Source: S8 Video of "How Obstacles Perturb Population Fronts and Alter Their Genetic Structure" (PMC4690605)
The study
The authors use bacteriophage T7 on E. coli lawns, with theory and simulations, to study how populations expand through environments containing regions where they cannot reproduce. T7 infects and lyses susceptible E. coli, releasing new phage.

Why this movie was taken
It is a randomly patterned lawn, unlike the printed single obstacles used elsewhere. A 5 µl drop of a dilute 3:1 mix of resistant and susceptible cells was spotted on 2xYT agar and grown about 18 h at 37 °C, each cell founding a microcolony. Yellow: susceptible BW25113 expressing venus YFP. Red: strain lacking waaC (needed for T7 adsorption, described as partially resistant) expressing mCherry. Lysis removes the fluorescence. T7 was added with a pipette tip on the left part of the lawn just before imaging. Single panel, stereomicroscope, transmitted brightfield plus fluorescence, 37 °C, one frame every 20 min, 0 to 26 h (printed clock). Scale bar 1000 µm. A separate control movie has no resistant cells.

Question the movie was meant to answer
How does phage spread over a lawn of intermixed susceptible and resistant patches, and what happens to each kind of patch over time?

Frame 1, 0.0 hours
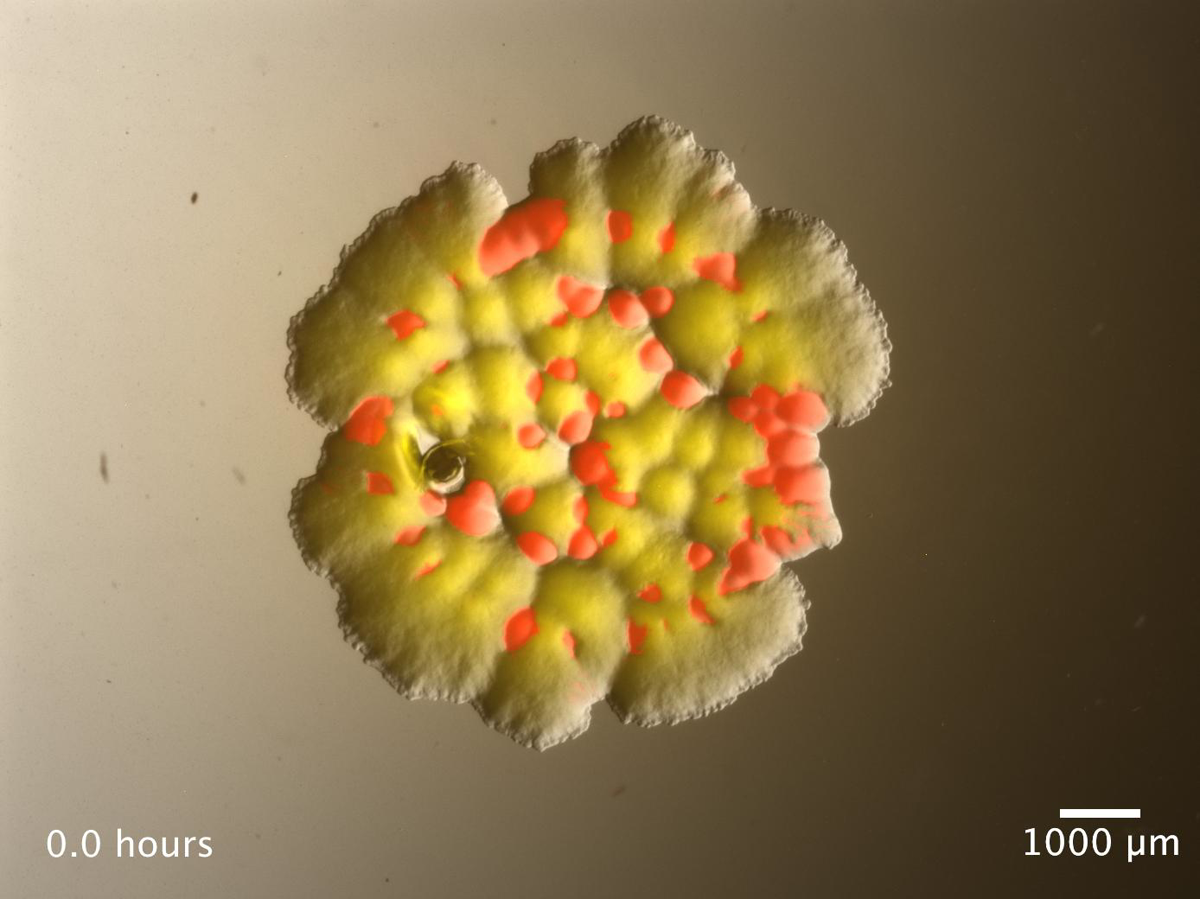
The system is a patchwork of two E. coli strains about to meet a virus that can multiply well in only one. T7 adsorbs to the lipopolysaccharide core of its host, replicates, lyses the cell and frees progeny that diffuse to neighbouring cells, so a plaque grows by repeated rounds of infection. The venus-expressing cells support this cycle. The mCherry cells lack WaaC, which adds the first heptose to the core, so they offer T7 little to bind and should act as obstacles that phage must go around, though resistance is only partial.

At 0 h, microcolonies have merged into a lawn about 7 mm across, with seams where neighbours collided. Although resistant cells were the majority in the inoculum, venus cells hold most of the area and nearly all of the spreading rim, while mCherry cells form compact domes, some clustered into a barrier at the margin farthest from the inoculation site. The truncated lipopolysaccharide probably slows their growth or spreading. The thin outer rim gives weaker venus signal, probably because fewer cells are stacked there.

The pipette tip has left a hole and displaced cells at the inoculation site; this is mechanical damage, and no lysis is yet visible beyond it. The test is which routes infection takes between the resistant patches.

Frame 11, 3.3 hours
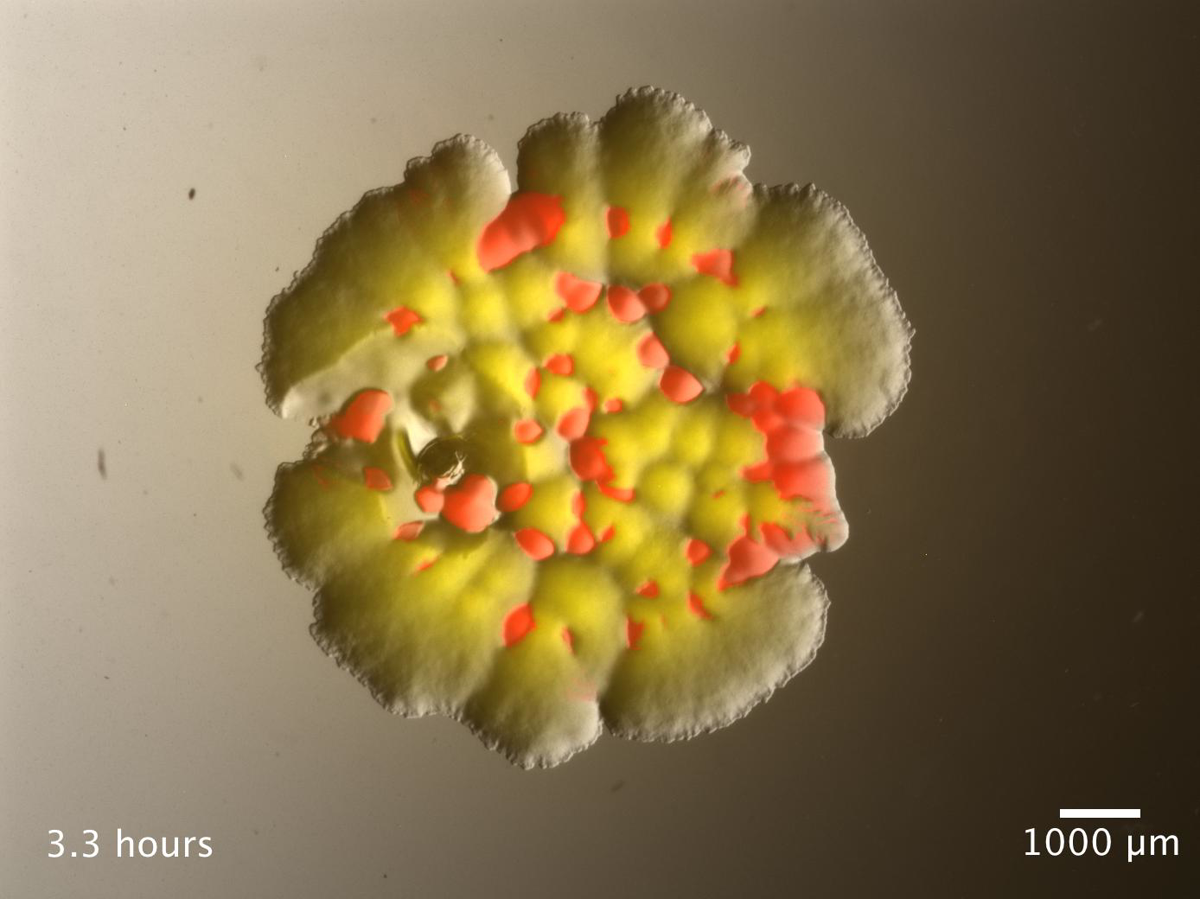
T7 has begun consuming the susceptible population: its lysis front has outgrown the tip wound and is advancing through the venus cells by roughly a quarter millimetre per hour. A faint clearing beside the inoculation site at about 1 h, probably after several unseen infection rounds, reaches the near colony margin by about 2 h and then widens. Toward the thicker interior, venus dims behind a distinct front but does not vanish, perhaps because deep cells lyse late or released protein lingers.

The mCherry patches inside the cleared zone persist, consistent with poor T7 adsorption. Lysis clears first on one flank of the resistant patch near the margin, then by about 2.3 h on its other side. The large dome beside the wound gives little shelter either: a dimmed crescent of venus spreads out from its far side from about 2.3 h, probably after phage came round its ends.

Uninfected venus rims meanwhile spread outward about 0.3 mm, far more than the resistant margin, supporting slower mutant spreading.

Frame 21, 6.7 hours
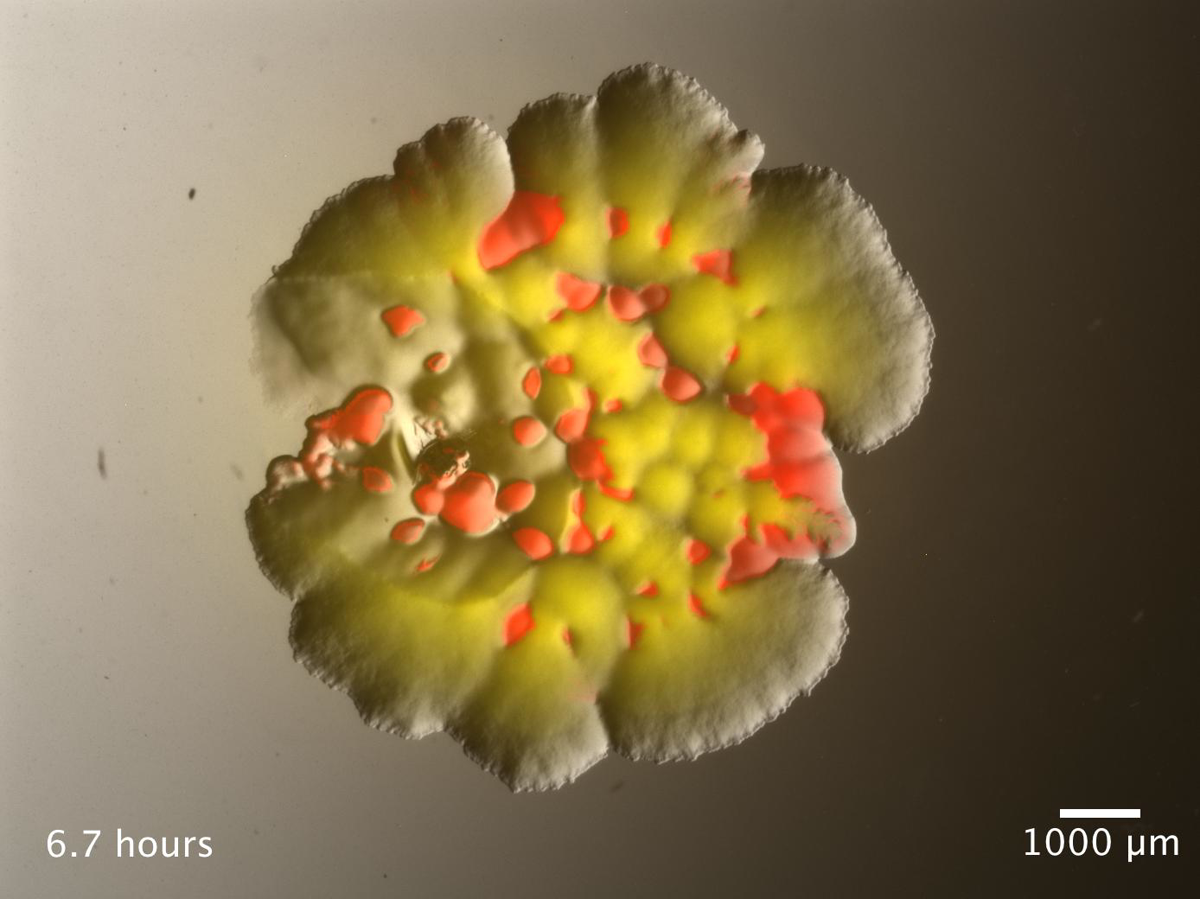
T7 is still spreading, fastest where its hosts are growing. The front crosses roughly 1 mm of the upper lobe near the colony margin but only 0.5 to 0.7 mm in the interior. Thinner, better-fed peripheral cells probably give quicker infection cycles and larger bursts. That lobe's rim spreads outward until lysis reaches it, then loses its crisp edge, while uninfected rims keep expanding.

The mCherry patches are becoming islands. The front passes through susceptible gaps on both sides of them and rejoins beyond. Behind the large dome, separate cleared areas merge into one smooth front, so the dome leaves no lasting shadow. A thin venus sliver survives between patches at the interior front, perhaps reached late.

From about 4 h, where susceptible cells lysed beside the marginal resistant patch, mCherry-bearing microcolonies swell into beads and that patch buds outward. Faint mCherry streaks lay there before lysis, so these are probably resistant survivors, previously few or buried, freed from competition and perhaps fed by lysate. The palest beads could be T7-resistant venus mutants, but their weak signal cannot settle this.

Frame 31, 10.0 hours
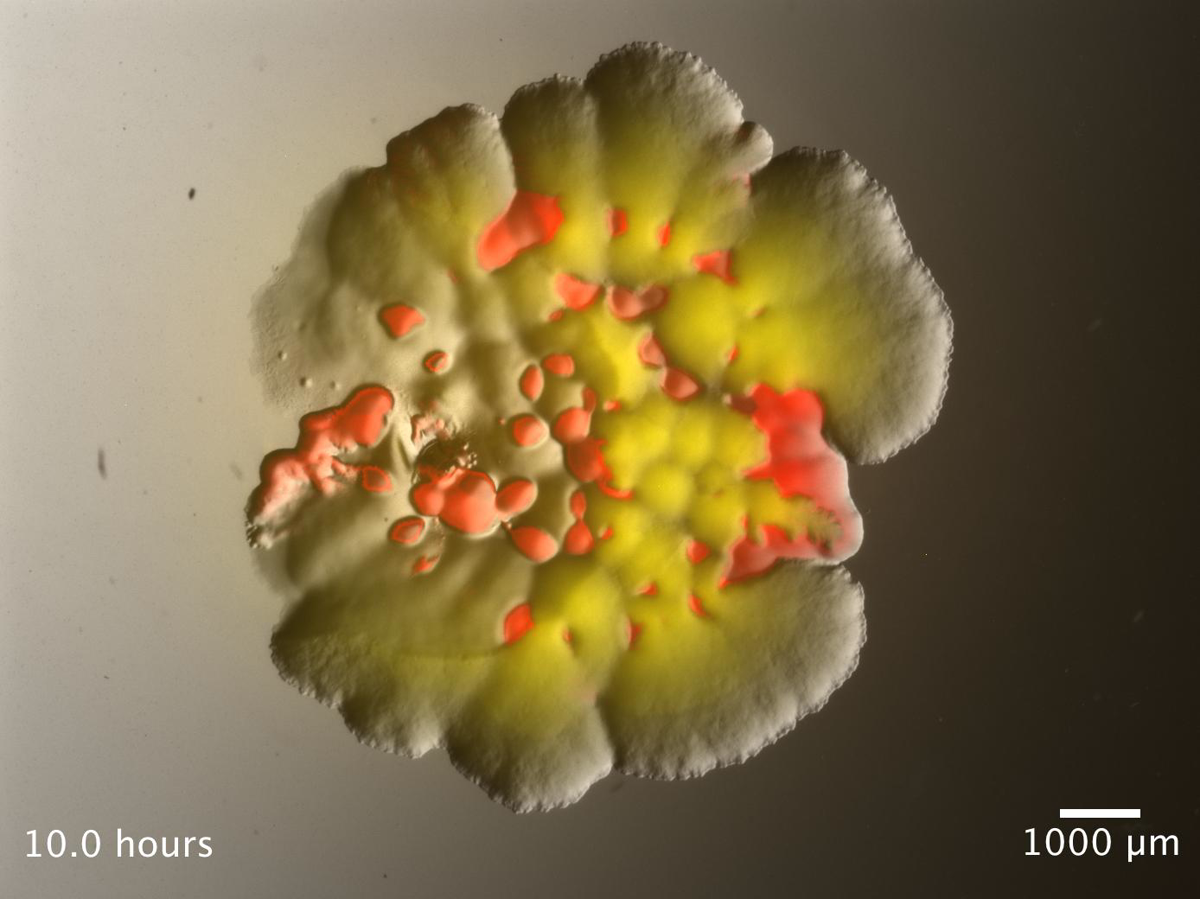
T7 keeps spreading, but its speed now depends clearly on the local terrain. Along the upper margin, lysis crosses the rest of the first lobe, roughly 1 mm or more, and that lobe's outer rim thins and blurs. The lower front advances about 0.8 mm, also erasing the nearby rim. In the interior, the surviving venus sliver is lost and the front reaches a chain of mCherry patches, while venus just beyond stays bright. The chain probably slows infection by leaving only narrow susceptible gaps, although crowded, starved hosts could do the same.

Resistant survivors are claiming the lysed ground: beads at the near margin fuse into a continuous mCherry outgrowth, and the dome beside the wound merges with a small neighbour. Some patches in the cleared zone develop brighter edges, probably growth on freed nutrients. A few isolated microcolonies also appear in the cleared lobe without obvious mCherry; they may be T7-resistant venus mutants or still too small to identify.

Uninfected venus rims gain another 0.25 mm, against about 0.1 mm for the far resistant margin.

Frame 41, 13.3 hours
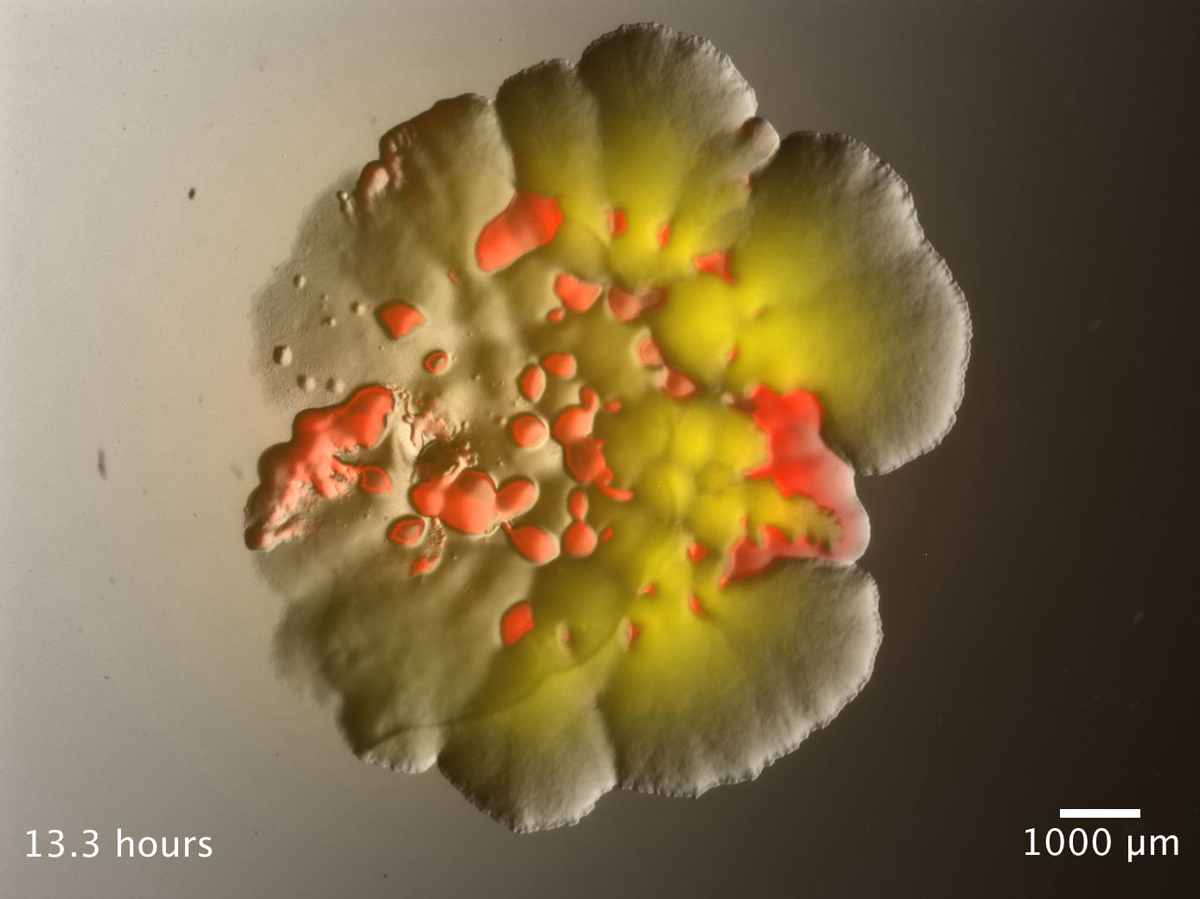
T7 is threading through the gaps in the resistant patches, so the chain it had reached by 10 h delayed it at most briefly. Beyond the lower chain, venus dims across more than half a millimetre of the crowded core, which shows that those hosts still support infection. A pocket farther up loses its venus from the wound-facing side until the whole pocket has dimmed, up to the mCherry chain on its far side, yet cells just beyond stay bright. At the large upper mCherry patch, a curved lysis front now emerges from the inner side, while venus behind it persists: phage probably entered around the patch, leaving a temporary shadow. In the lower lobes, the front gains about 1 mm and blurs another stretch of rim.

mCherry outgrowths appear along the lysed upper rim, where faint mCherry streaks lay before lysis, so they probably grow from rare resistant cells carried there during earlier expansion. Isolated microcolonies enlarge without clear mCherry. Similar beads have also appeared by this time in the control lawn, which has no resistant strain, so most are probably T7-resistant descendants of the susceptible cells. Uninfected venus rims gain another 0.2 mm, about twice the resistant margin's advance.

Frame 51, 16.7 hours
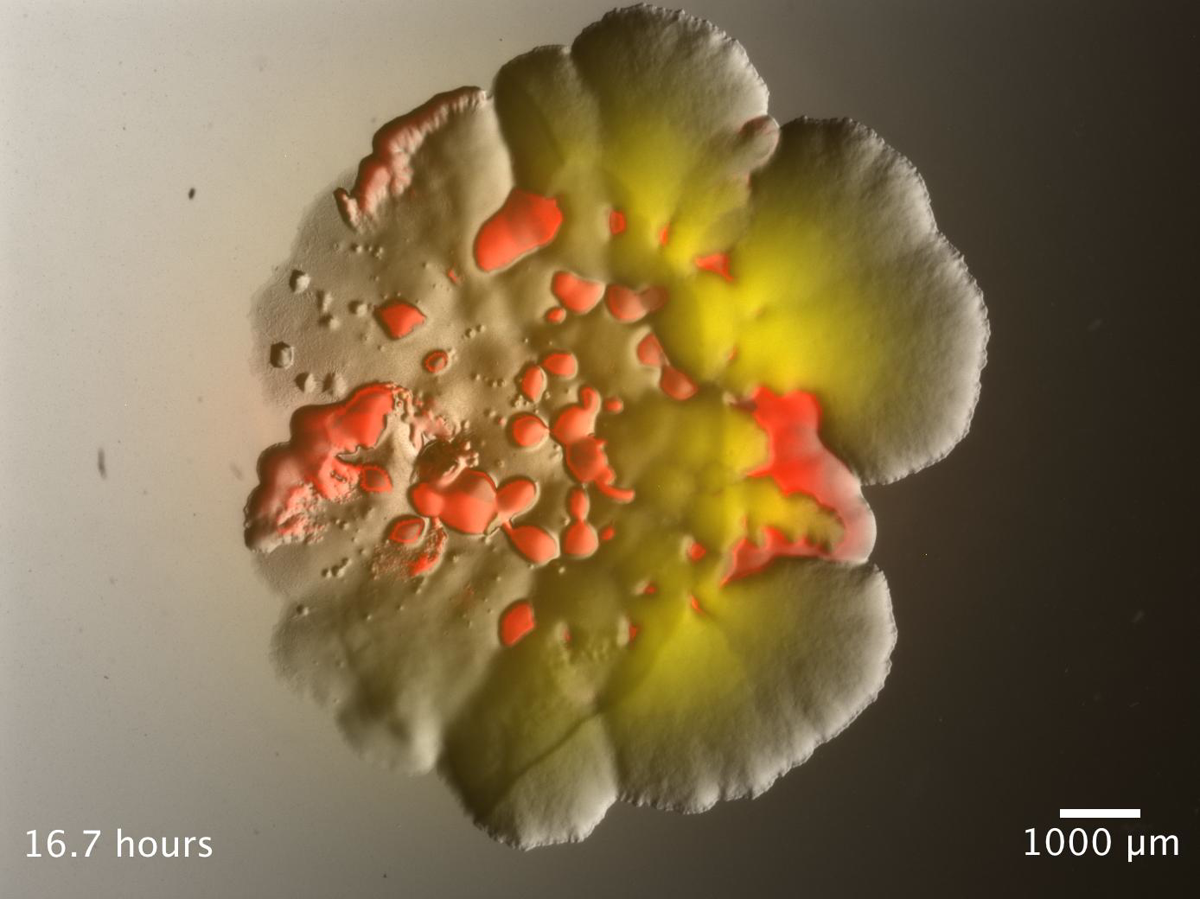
T7 is now reaching hosts on the far side of the resistant patches, again at terrain-dependent speed. In the lower lobes its front crosses roughly another 0.9 mm and blurs one more stretch of rim. At the large upper mCherry patch, two limbs of the front, one round each end, meet beyond it in a kink, and the venus just behind the patch is lost, confirming that its shadow was temporary. Farther up the interior, the front emerges beyond the mCherry chain at about 15 h, less than an hour later than its usual pace would give, and moves 0.3 to 0.4 mm past it: the narrow gaps let phage through. In the crowded core the front crosses another 0.6 mm, leaving bright venus only ahead of it, beside the far resistant barrier and between that barrier's arms.

Survivors are recolonizing: mCherry outgrowths along the lysed upper rim join into a continuous band, and new beads without clear mCherry dot the cleared ground, including the recently lysed lower core. Their scattered origins fit rare resistant mutants, probably fed by lysate. Uninfected venus rims gain about 0.2 mm, against 0.1 mm for the resistant margin.

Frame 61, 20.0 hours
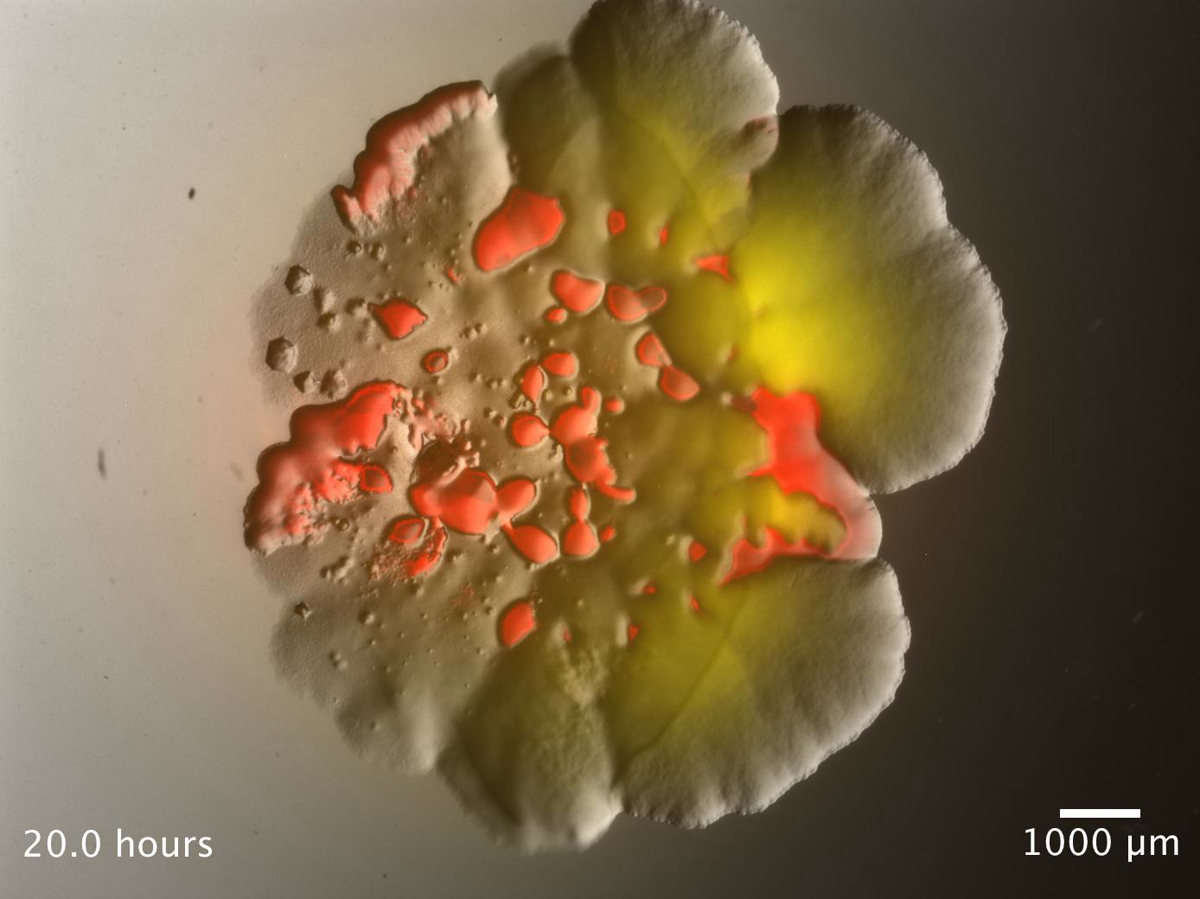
T7 is now loose on both flanks of the far barrier. Beyond the upper mCherry chain, the front crosses another 0.6 mm to the edge of the largest uninfected lobe. In the lower lobes the front crosses a lobe seam and blurs at least another millimetre of rim; above, one narrow lobe's crisp edge is lost and lysis enters its neighbour. Seams between susceptible microcolonies therefore do not stop infection.

In the crowded core the front crosses the last 0.6 mm or so to the base of the far barrier and moves into the recess between its arms, at about 0.2 mm/h. Crowding therefore slows T7 little, and venus survives intact only in the inner part of the recess because the front has not yet arrived. Behind the front, venus falls only partway, probably because protein lingers or deep cells stay unlysed.

Embedded mCherry patches barely change, whereas the band on the upper lysed rim thickens, probably because fresh nutrients favour survivors there. Beads without clear mCherry enlarge slowly. Uninfected venus rims gain about 0.2 mm, so host growth cannot outrun lysis.

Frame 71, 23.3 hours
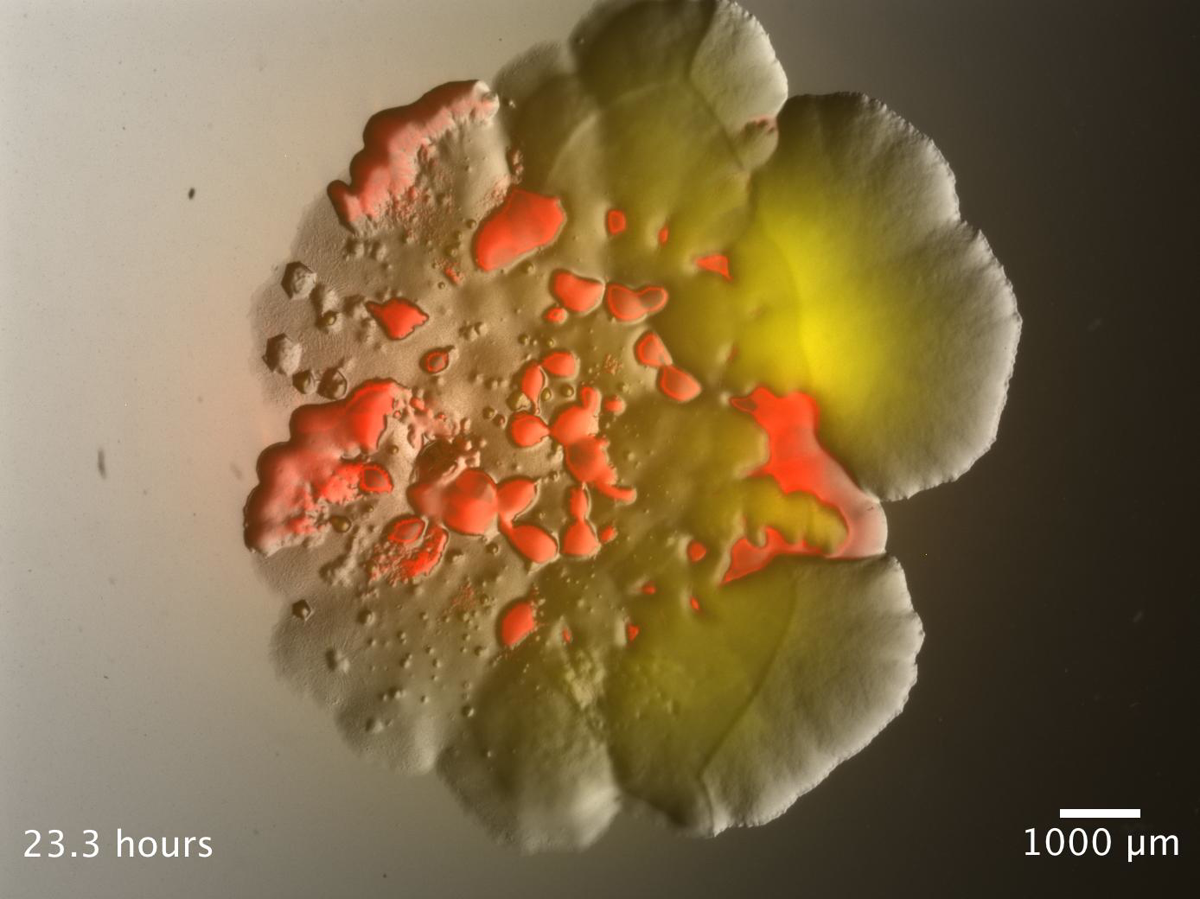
T7 has broken into the last large host reserve. Its lysis front enters the largest uninfected lobe through the stretch between the upper mCherry patches and the far barrier, as a dimmed arc of venus bulging toward the rim after roughly 0.6 mm of advance. The arc lies close to where distance from the inoculation site alone would put it, an hour or so late, so the patches bent the route but hardly protected the hosts behind them. In the lower lobe the front gains about 1 mm, and in the narrow upper lobe only a wedge of rim still looks intact.

Between the barrier's arms the front keeps moving inward and is now about two-thirds of the way in. The venus it has passed is dimmer by roughly a quarter, so infection is steady there even in a recess open on one side.

Resistant cells gain where hosts have lysed: a small pre-existing tip of the barrier facing the cleared core gains a bright mCherry edge, probably renewed growth, mCherry specks multiply inside the upper band, and fine beads, mostly without clear mCherry, dot the lower core. Uninfected venus rims spread another 0.2 mm, far slower than lysis.

